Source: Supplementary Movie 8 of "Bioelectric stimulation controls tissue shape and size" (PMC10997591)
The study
The authors grow hollow, single-layered 3D cysts of MDCK-II canine kidney cells in a basement-membrane hydrogel, apply a direct-current electric field in a perfused bioreactor, and film how the living tissue responds.

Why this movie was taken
It is a live confocal recording (40x, spinning disk) of one MDCK cyst under medium current (1.1 mA/mm², about 7.5 V/cm); the legend lists no inhibitor. Left panel, green: membrane dye (MemGlow 488). Right panel, blue (called cyan in the legend): nuclei (Hoechst 33342). The two panels show the same cyst. The label "Field -->" marks stimulation, with the field pointing right: the anode is on the left and the cathode on the right. The printed clock runs from 0 to 122 min over 50 frames, so about 2.5 min per frame; the legend instead says 10 min per frame and 3 h of stimulation, so exact timing is unsure. Scale bar 50 µm.

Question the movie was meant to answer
Do the cyst's overall size, the shape of its wall and hollow interior, and the arrangement of its cells and nuclei change while the field is on, and if so, how?

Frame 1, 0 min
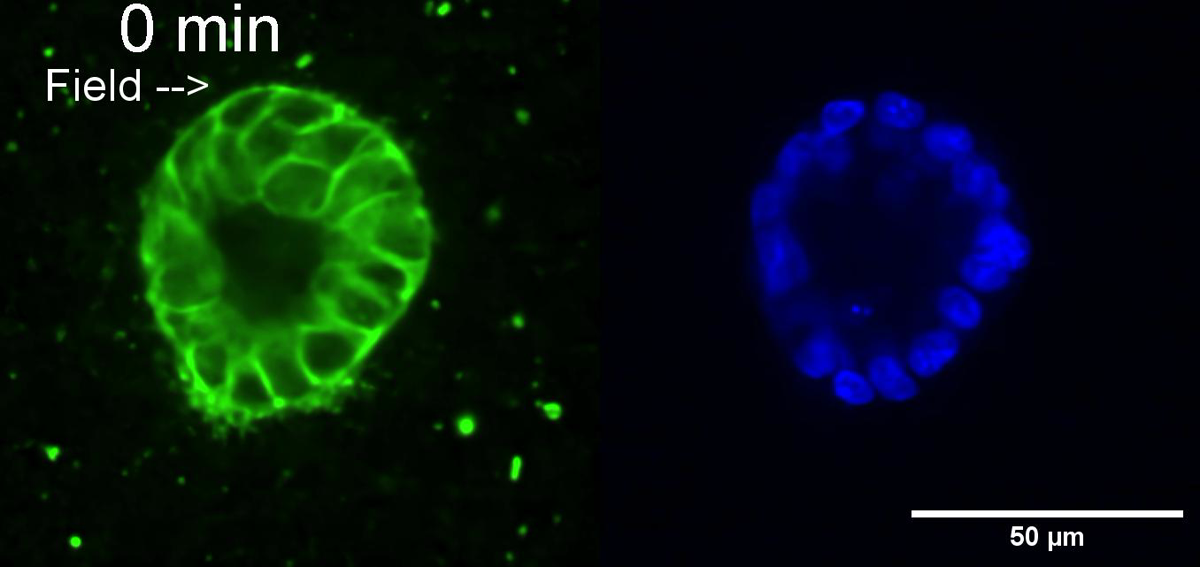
The MDCK cyst is a closed epithelial shell one cell thick around a fluid-filled lumen. In such cysts, basal membranes face the hydrogel and apical membranes face the lumen. Tight junctions seal neighbours together and separate these two surfaces. Known ion transport, notably chloride secretion into the lumen with sodium and water following (PMC3594167), inflates the cavity against the tension of the wall, so lumen size reflects the balance of secretion, leak and contractility. A field across this shell should polarise the anode-facing and cathode-facing cells in opposite senses, and could alter ion and water transport, cell shape or migration. The experiment asks which of these changes the tissue makes.

At the start the cyst is intact and slightly taller than wide, roughly 55–60 µm across, with one dark lumen of about 20 µm. MemGlow outlines tall, wedge-shaped cells, and the Hoechst-stained nuclei form a ring toward their basal side, as expected of a polarised epithelium. The wall looks thicker and multilayered on one flank, probably because cells there are cut obliquely. Basal membrane is rough and punctate at the opposite pole, perhaps from protrusions or dye-laden matrix. Neither feature follows the anode–cathode axis, but the cathode-facing wall is already somewhat taller, about 15–20 µm against 13–14 µm on the anode side, and the lumen sits slightly toward the anode. With no field-off frames, this could be natural unevenness or a response already under way.

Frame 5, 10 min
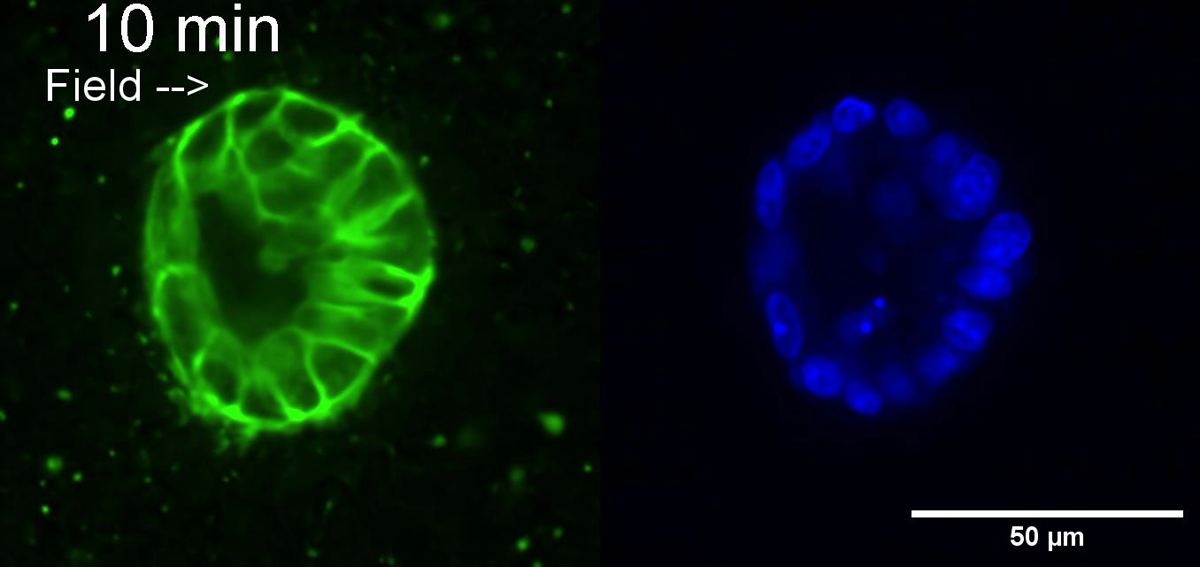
The cyst becomes more asymmetric along the field axis before any swelling, because its cells have begun sliding toward the cathode. Relative to gel spots, Hoechst-stained nuclei on both flanks move about 1–2 µm cathodally, and a nucleus on the upper anode-facing wall slides about 4 µm along the wall toward the upper flank. The anode-facing wall thins from about 13 to 10–12 µm, while cathode-facing cells become slightly taller and narrower, converging on the lumen. The lumen lengthens parallel to the anode-facing wall and shifts toward it. The cyst stays about 54 µm wide, so cell arrangement is changing more than enclosed volume.

The first step coincides with a change in focal plane, which could exaggerate the shape change, but nuclear movement and thinning continue afterwards, when the plane is steadier. Movement on both flanks in the same sense argues against simple rotation in the plane and favours cells crowding toward the cathode. The field should also hyperpolarise outward-facing membranes on the anode side and depolarise those on the cathode side, so opposite changes in ion flux, cell volume or contractility remain plausible. Small Hoechst spots and a faint rounded body in the lumen are probably shed cell material.

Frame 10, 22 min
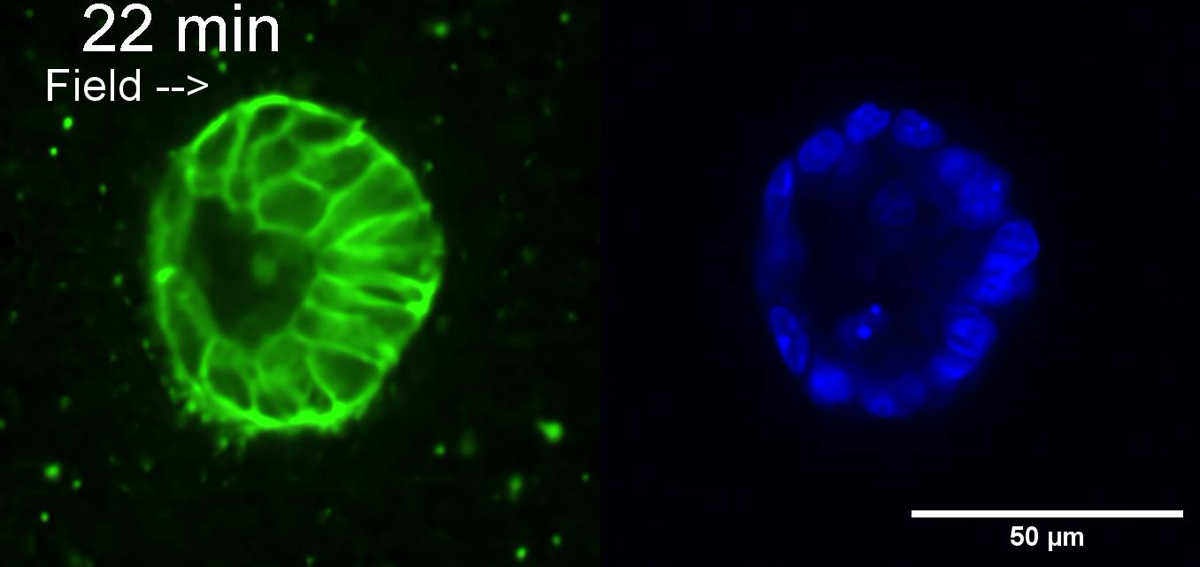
The cyst keeps redistributing its cells along the field without swelling, still about 54 µm wide. Most Hoechst-stained nuclei move 1–3 µm toward the cathode relative to fixed spots in the gel, with those on the flanking walls among the furthest. The cyst's outline shifts the same way by about 1 µm, so most flank nuclei also advance along the wall. Cathode-facing nuclei become more closely packed and overlap among the tall columns, while the anode-facing wall thins further, to about 10 µm or less, and its upper nucleus narrows. The shift is gradual, which strengthens the case for cells crowding toward the cathode. Both flanks move in the same sense, which rotation in the plane would not produce, although a small focus change could contribute, since a flank cell comes into clear outline.

This probably combines cathode-directed movement of cells, known in MDCK sheets, with stretching of the wall they leave behind. Because junctions hold neighbours together, crowding on one side should make cells columnar and the opposite side flatter. Asymmetric ion and water flux remains possible. The lumen stays sealed off and its apical border looks sharper, but no sustained inflation is evident, so secretion has not visibly outpaced leak.

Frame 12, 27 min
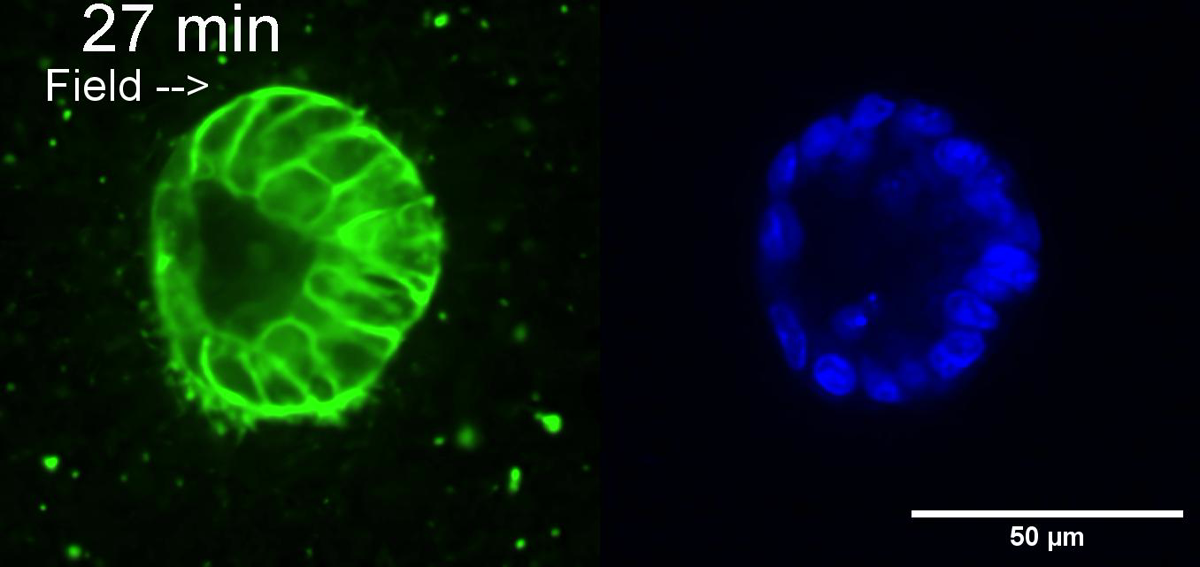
The cyst continues to redistribute its cells without swelling, staying about 54 µm across along the field axis. Most upper-flank Hoechst-stained nuclei advance another 0.5–1.5 µm toward the cathode relative to gel spots. The anode-facing wall thins from about 10 to 8 µm at mid-height, while the cathode-facing columns gain 1–2 µm. Both trends are already present in the first half of the interval, before any focus change. The lumen still lies toward the anode and now tapers to a point between the tall cathode-facing cells.

Some cathode-facing cells bulge into the lumen with rounded apical ends. A lumen at high pressure would tend to flatten apical surfaces, so the doming probably reflects crowding or cell swelling against weak luminal pressure, though pressure is not measured here. The rounded profile on the upper flank contains its own faint nucleus well inside the basal ring, so it is probably a wall cell cut obliquely and says little about pressure.

In the last step gel spots and the luminal body change in focus, so the optical section has moved. A nucleus now clear midway along the anode-facing wall likely came into view this way, so the sparse nuclei there earlier partly reflected the plane. No division, cell loss or wall rupture is evident.

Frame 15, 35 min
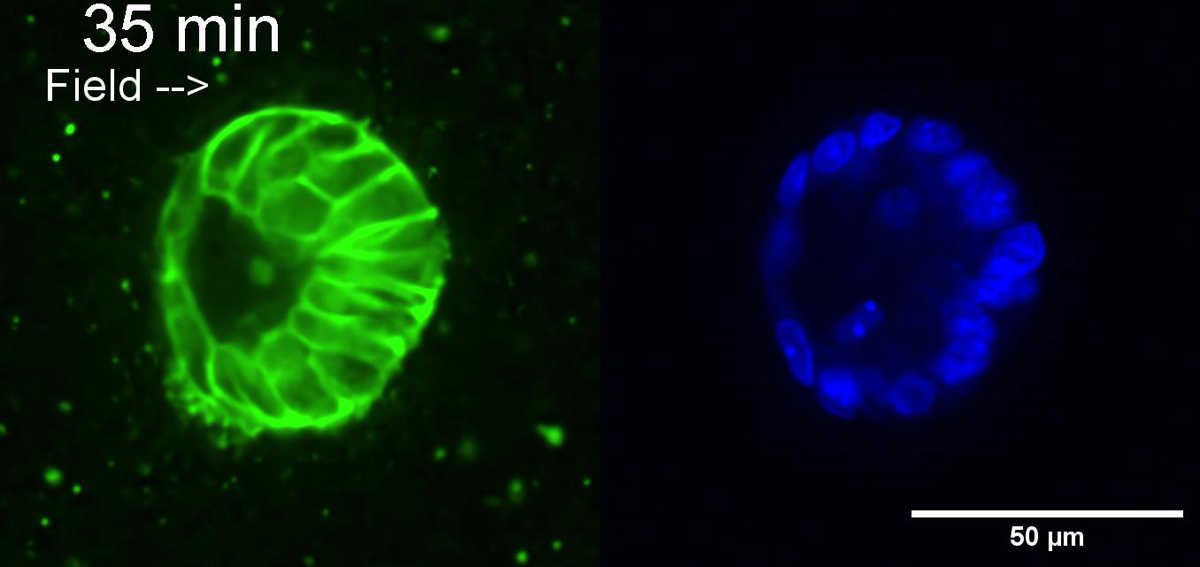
The cyst sharpens its polarised shape without swelling, still about 53–54 µm along the field axis. Upper-flank nuclei slide another 1–2 µm toward the cathode relative to gel spots, and one at the lower pole moves as far. The outer edge of the anode-facing wall follows by about 0.7 µm, while the cathodal edge hardly moves. Cathode-facing cells remain tightly packed and gain about 1 µm in height, with narrow lateral borders running side by side and overlapping nuclei clustered near their basal ends. The anode-facing cells thin to about 7 µm, with the lower cell now clearly drawn out along the wall. This supports a stretched anode side and a crowded cathode side, probably held together by junctions as cells pull or shift cathodally.

Around 30–32 min the luminal body sharpens and the mid-wall anodal nucleus fades, so the section has probably returned near its plane at 22 min. Compared directly with that earlier view, the anode-facing wall has thinned from about 10 to 7 µm and the cathode-facing wall has grown by about 2–3 µm, so the change is real and gradual.

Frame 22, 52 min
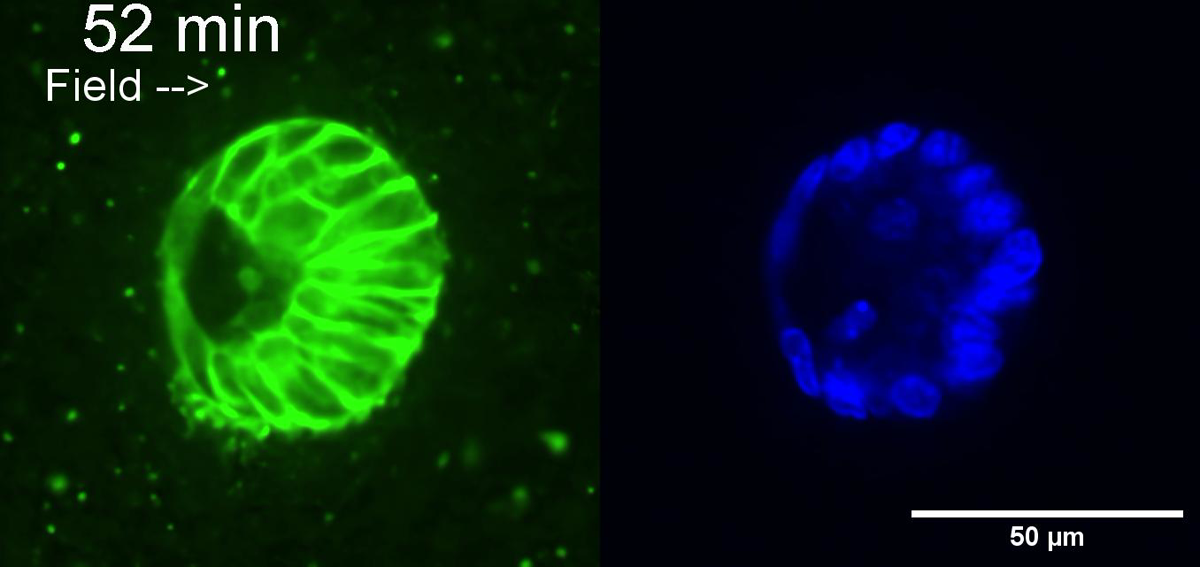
The cyst keeps shifting its wall cells around the lumen without swelling: it is about 52–53 µm across along the field axis, marginally smaller. Hoechst-stained nuclei on the upper flank slide 1–2 µm toward the cathode relative to gel spots, while the nucleus at the cathodal pole does not advance. The flank cells are therefore probably converging on a stalled, already crowded pole. On the upper anode-facing wall, nuclei become a long, thin streak, as expected if that sheet is being stretched or if two nuclei lie end to end. The sheet is now only about 4–5 µm thick over much of its length.

The apical ends of the cathode-facing columns reach about 3 µm further toward the anode, and the lumen's section falls by about a fifth; debris inside it drifts the same way. Earlier column growth was largely matched by thinning of the opposite wall, but that sheet now has little left to give, so further lengthening encroaches on the lumen. Lengthening columns could displace luminal fluid; leak exceeding secretion is another possibility. The changes are gradual, but brighter, blurred wall borders and small focus shifts leave true volume loss unproven.

The cathodal edge retreats by somewhat less than 1 µm, so the cyst as a whole is not steadily migrating toward the cathode.

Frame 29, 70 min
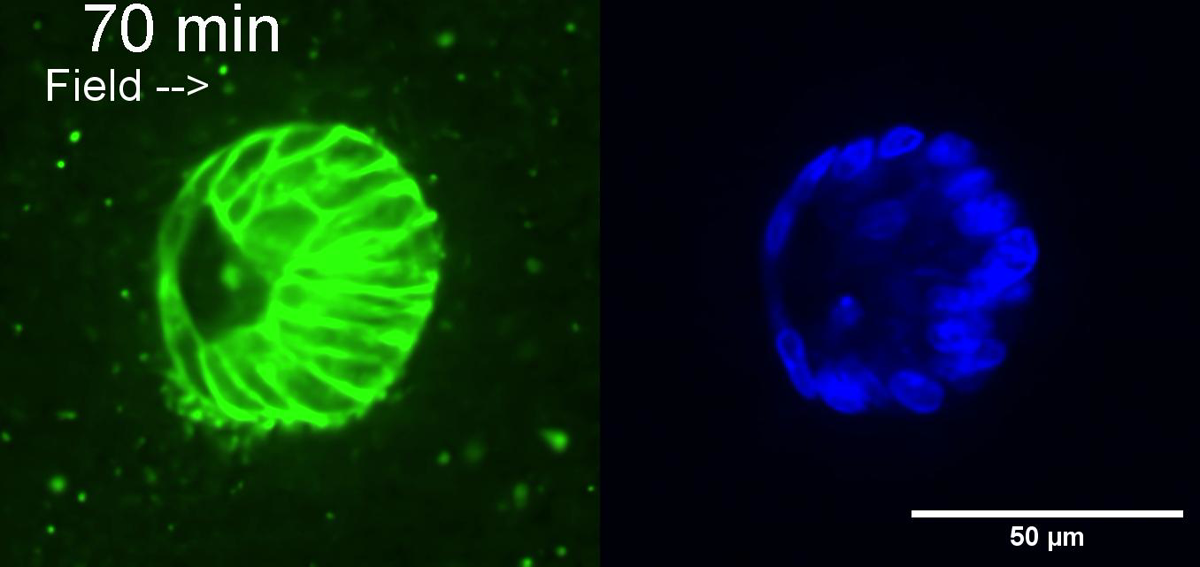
The cyst is losing luminal space as its cathode-facing cells lengthen. The columns' apical front advances 3–4 µm toward the anode while their basal edge slips back only about 1 µm the same way. The lumen narrows by about 3 µm and its section falls by roughly a third, and its pointed recess between the columns closes into a straighter border. The luminal body drifts anodally with that front. The change is spread over the interval while gel spots stay in focus, which strengthens the earlier hint of luminal shrinkage.

The thin anode-facing wall has begun to bow outward, by about 1 µm, so width stays near 52–53 µm while the shell shortens by about 2 µm across the field. Columns may be pressing fluid against this sheet. The section of the whole cyst hardly changes, so much of the lost lumen is taken up by thicker wall within the plane; fluid loss through leak or reduced secretion is plausible, but one optical section cannot prove it. Upper-flank nuclei creep up to about 1 µm cathodally, slower than before, and some lower cathodal nuclei now sit at different depths, as if crowded columns must stagger them to fit.

The long nuclear streak on the upper anode-facing wall now resolves into two flattened nuclei end to end, so it did not represent one greatly stretched nucleus.

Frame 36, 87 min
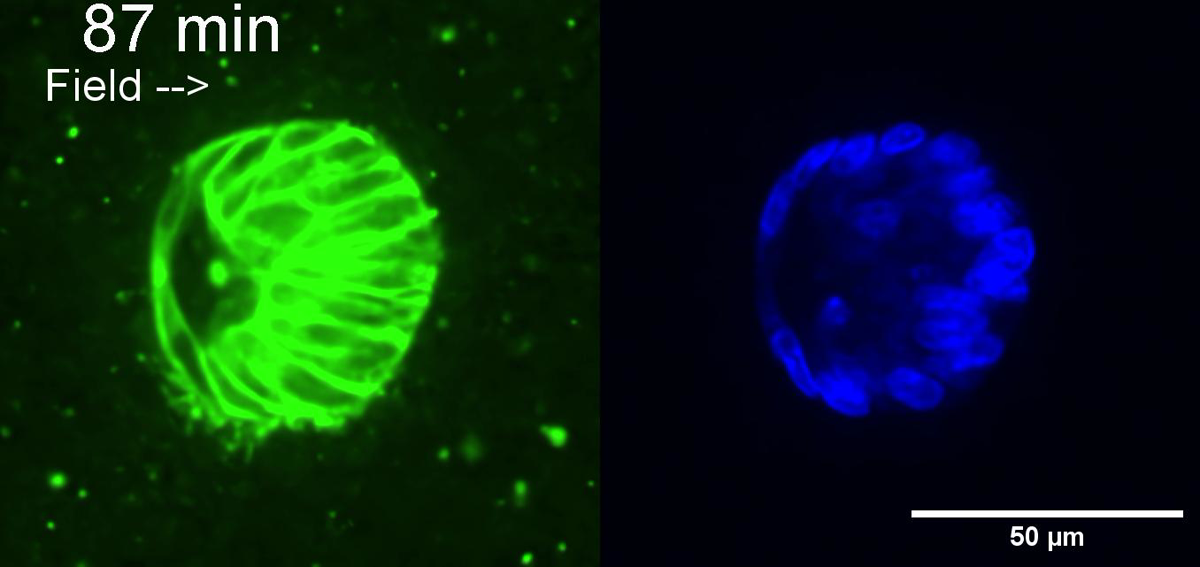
The cyst keeps converting luminal space into column height. The cathode-facing columns push their apical front 2–3 µm further toward the anode while their basal edge slips back by less than 1 µm. The luminal body drifts the same way by about 2 µm, and the thin anode-facing wall continues to bow outward by about another 1 µm. The lumen is therefore narrower, its section down by about a fifth, but also displaced. The lengthening columns are probably pushing fluid against this compliant sheet, though slow leak or movement of lumen out of the section remains possible, since haze now fills its lower part.

Upper-flank nuclei creep only about 0.5 µm cathodally, while those at the cathodal pole do not advance, which fits a crowded pole. Hair-like basal membrane persists on the lower anode-side flank and looks clearer, perhaps as protrusions or retraction fibres, but MemGlow signal has risen throughout the tissue, so this need not be new structure.

The shell is about 0.5–1 µm taller and wider than at 70 min. The lumen continues to shrink even as the outline grows slightly, so outer size alone is a poor guide to luminal fluid.

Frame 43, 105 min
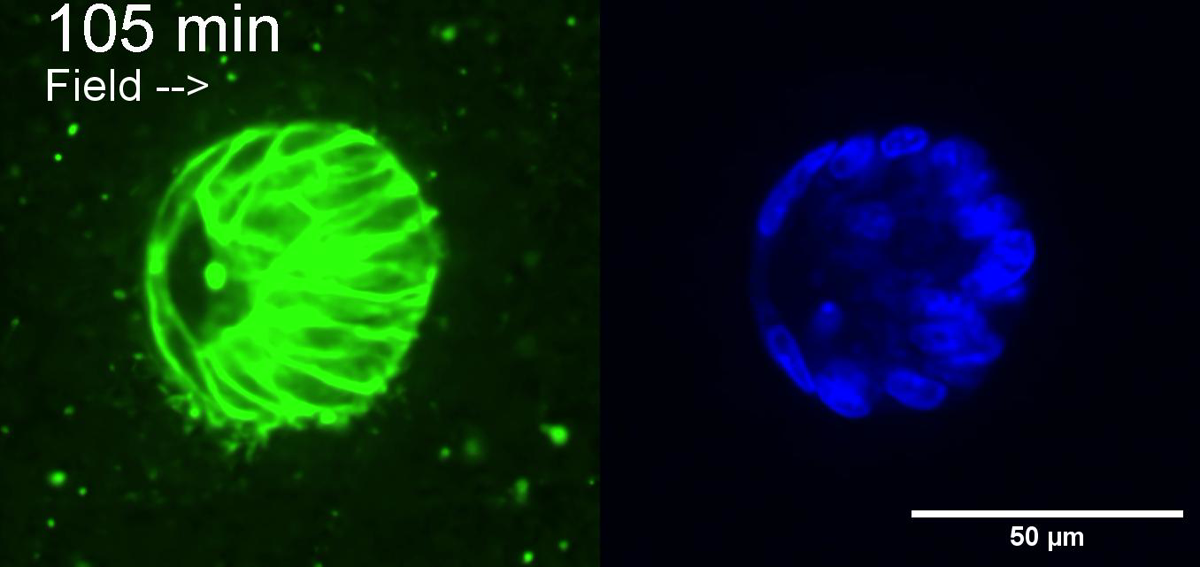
The cyst now largely holds its polarised form, and the remaining movement is mostly its lumen and thin anode-facing wall edging toward the anode. That wall bows outward gradually by about another 1 µm while the cathodal edge stays put, making the cyst about 54–56 µm wide. The upper columns' apical border and a Hoechst-stained luminal fragment move 1–1.5 µm the same way. The lumen keeps nearly its earlier width, so it is being displaced more than emptied. Bulky columns probably still press fluid against the compliant sheet, but there is no sign of rupture or rapid leak.

Most nuclei along the upper flank no longer advance measurably toward the cathode, and those at the pole stay still. Crowding has probably neared a mechanical limit, although adaptation to the field is also possible: flat MDCK sheets also begin to slow after about an hour in a constant field (PMC11186957). Cathodal nuclei look more blurred and overlapped, but a small focus shift could explain this. The rounded luminal body appears larger, but it has been taking up MemGlow and its signal is now saturated, which would broaden its apparent edge; added membrane material or a different section through it could also contribute.

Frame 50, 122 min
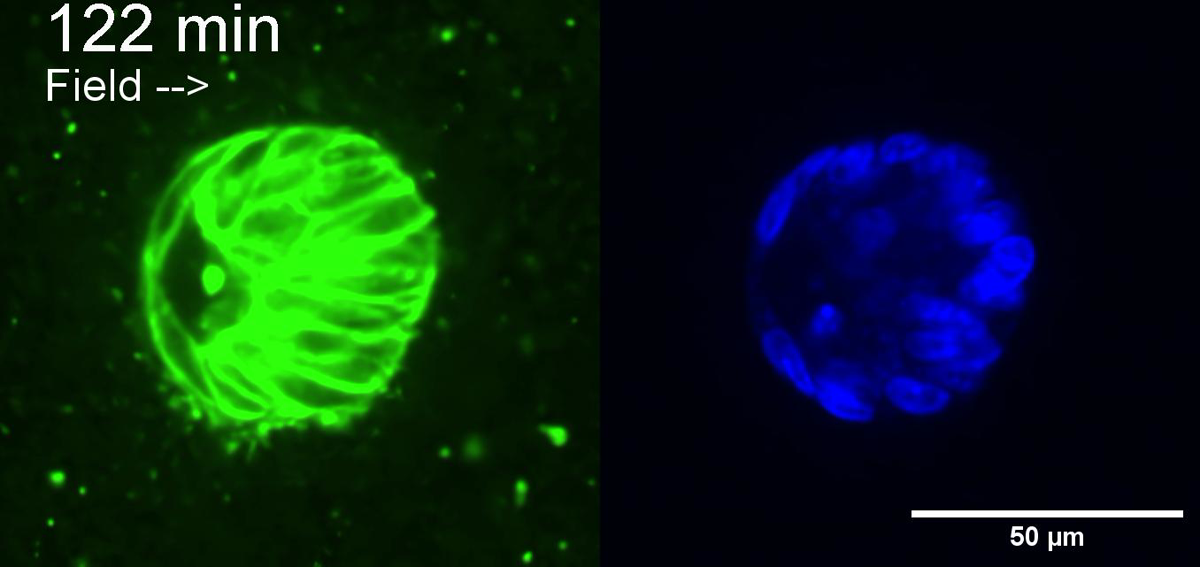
The cyst has nearly settled into its field-aligned form: cathode-facing cells remain tall and crowded, while anode-facing cells remain a thin, intact sheet. Their wall creeps outward by at most another 1 µm, making the cyst about 55 µm across, but this time the columns' apical front barely advances. Column growth in this section therefore cannot readily explain the latest bowing. The visible lumen does not enlarge, so fluid gain is not supported either; wall creep or cell movement out of plane are possible. Nuclei at the cathodal pole and upper flank do not move measurably along the field, consistent with a mechanical limit or adaptation.

The Hoechst-positive luminal fragment becomes clearer within membrane haze, probably as shed cell debris, whereas the rounded luminal body has only a trace of Hoechst signal, far below a nucleus. That body is no larger now, and its membrane signal stays saturated, so it is probably shed membrane that has loaded with dye and not an intact cell.

Overall, this movie shows cell redistribution and lumen displacement without clear inflation. Cathodal crowding fits best, but an ion-transport contribution remains untested here.

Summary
An MDCK cyst is a sealed epithelial shell whose lumen size depends on secretion, leak and wall mechanics. At 0 min its cathode-facing wall is only slightly taller than its anode-facing wall. Nuclei on both flanks then slide toward the cathode: upper-flank nuclei travel about 6–8 µm by 52 min, and little afterwards, while nuclei at the cathodal pole stall. Anode-facing cells flatten as they are drawn along the wall, thinning it from about 13 µm to 7 µm by 35 min and 4–5 µm by 52 min. Cathode-facing cells lengthen throughout, from 15–20 µm to about 35 µm or more. Focus shifts at the start and near 27 min exaggerate single steps, but the trend is gradual. Until about 35 min column growth is matched by anodal thinning, so the lumen shifts without shrinking. Once the anodal sheet is thin, the columns encroach on the lumen, whose section falls by about half between 35 and 70 min. From about 52 min the thin sheet bows outward, by about 4 µm in all. By 105–122 min the form has nearly settled. Cathode-directed cell movement, transmitted through junctions, probably crowds one side and stretches the other. Its slowing may reflect crowding or adaptation, since flat MDCK sheets also begin to slow after about an hour in a constant field (PMC11186957). Field-altered ion transport remains an alternative or additional cause.

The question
Wall shape, lumen and cell arrangement change clearly, but overall size changes little. The cyst stays about 52–56 µm wide along the field and shortens across it by about 6 µm, becoming rounder without inflating; its section stays within a few per cent of its starting area. Comparing 0, 22, 52, 87 and 122 min shows the anodal wall thinning, the cathodal wall thickening, and the central lumen becoming a narrow, anode-displaced crescent with roughly a third of its initial section. Nuclei become sparse and flattened anodally, crowded and overlapping cathodally. Strong asymmetry therefore does not require inflation. Companion movies support this: one cyst inflates nearly evenly, another inflates while thickening toward the cathode. The movie answers clearly for this section and partly overall: focus shifts, one optical plane, one cyst, no field-off control, rising MemGlow signal and uncertain timing leave volume, mechanism and generality unresolved.

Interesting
1. Lower cathodal nuclei occupy increasingly staggered depths, while nuclei at the pole stay basal. Crowding may be making this epithelium pseudostratified. Confidence is moderate, because overlapping cells blur depth. Sparse nuclear labelling with 3D segmentation would show whether each cell still spans the wall.

2. The wall's cross-sectional area is conserved within about 10% as the cathodal side roughly doubles in height, which suggests redistribution more than general cell swelling; a small rise comes mainly after 52 min. Confidence is low to moderate, since areas come from one plane and late lumen borders are hazy. Volumetric imaging of individual cells, with ion-transport inhibitors compared against migration or myosin inhibitors, would separate these causes.

3. Hair-like basal membrane persists at the lower pole and looks clearer on its anode side. It could be protrusions, or retraction fibres marking where cells stay attached as others shift. Confidence is low, because it was present at the start, may be dye-laden matrix, and the MemGlow signal roughly doubles over the movie. Actin and integrin reporters with labelled matrix, plus field reversal, would test whether it is adhesive and field-responsive.

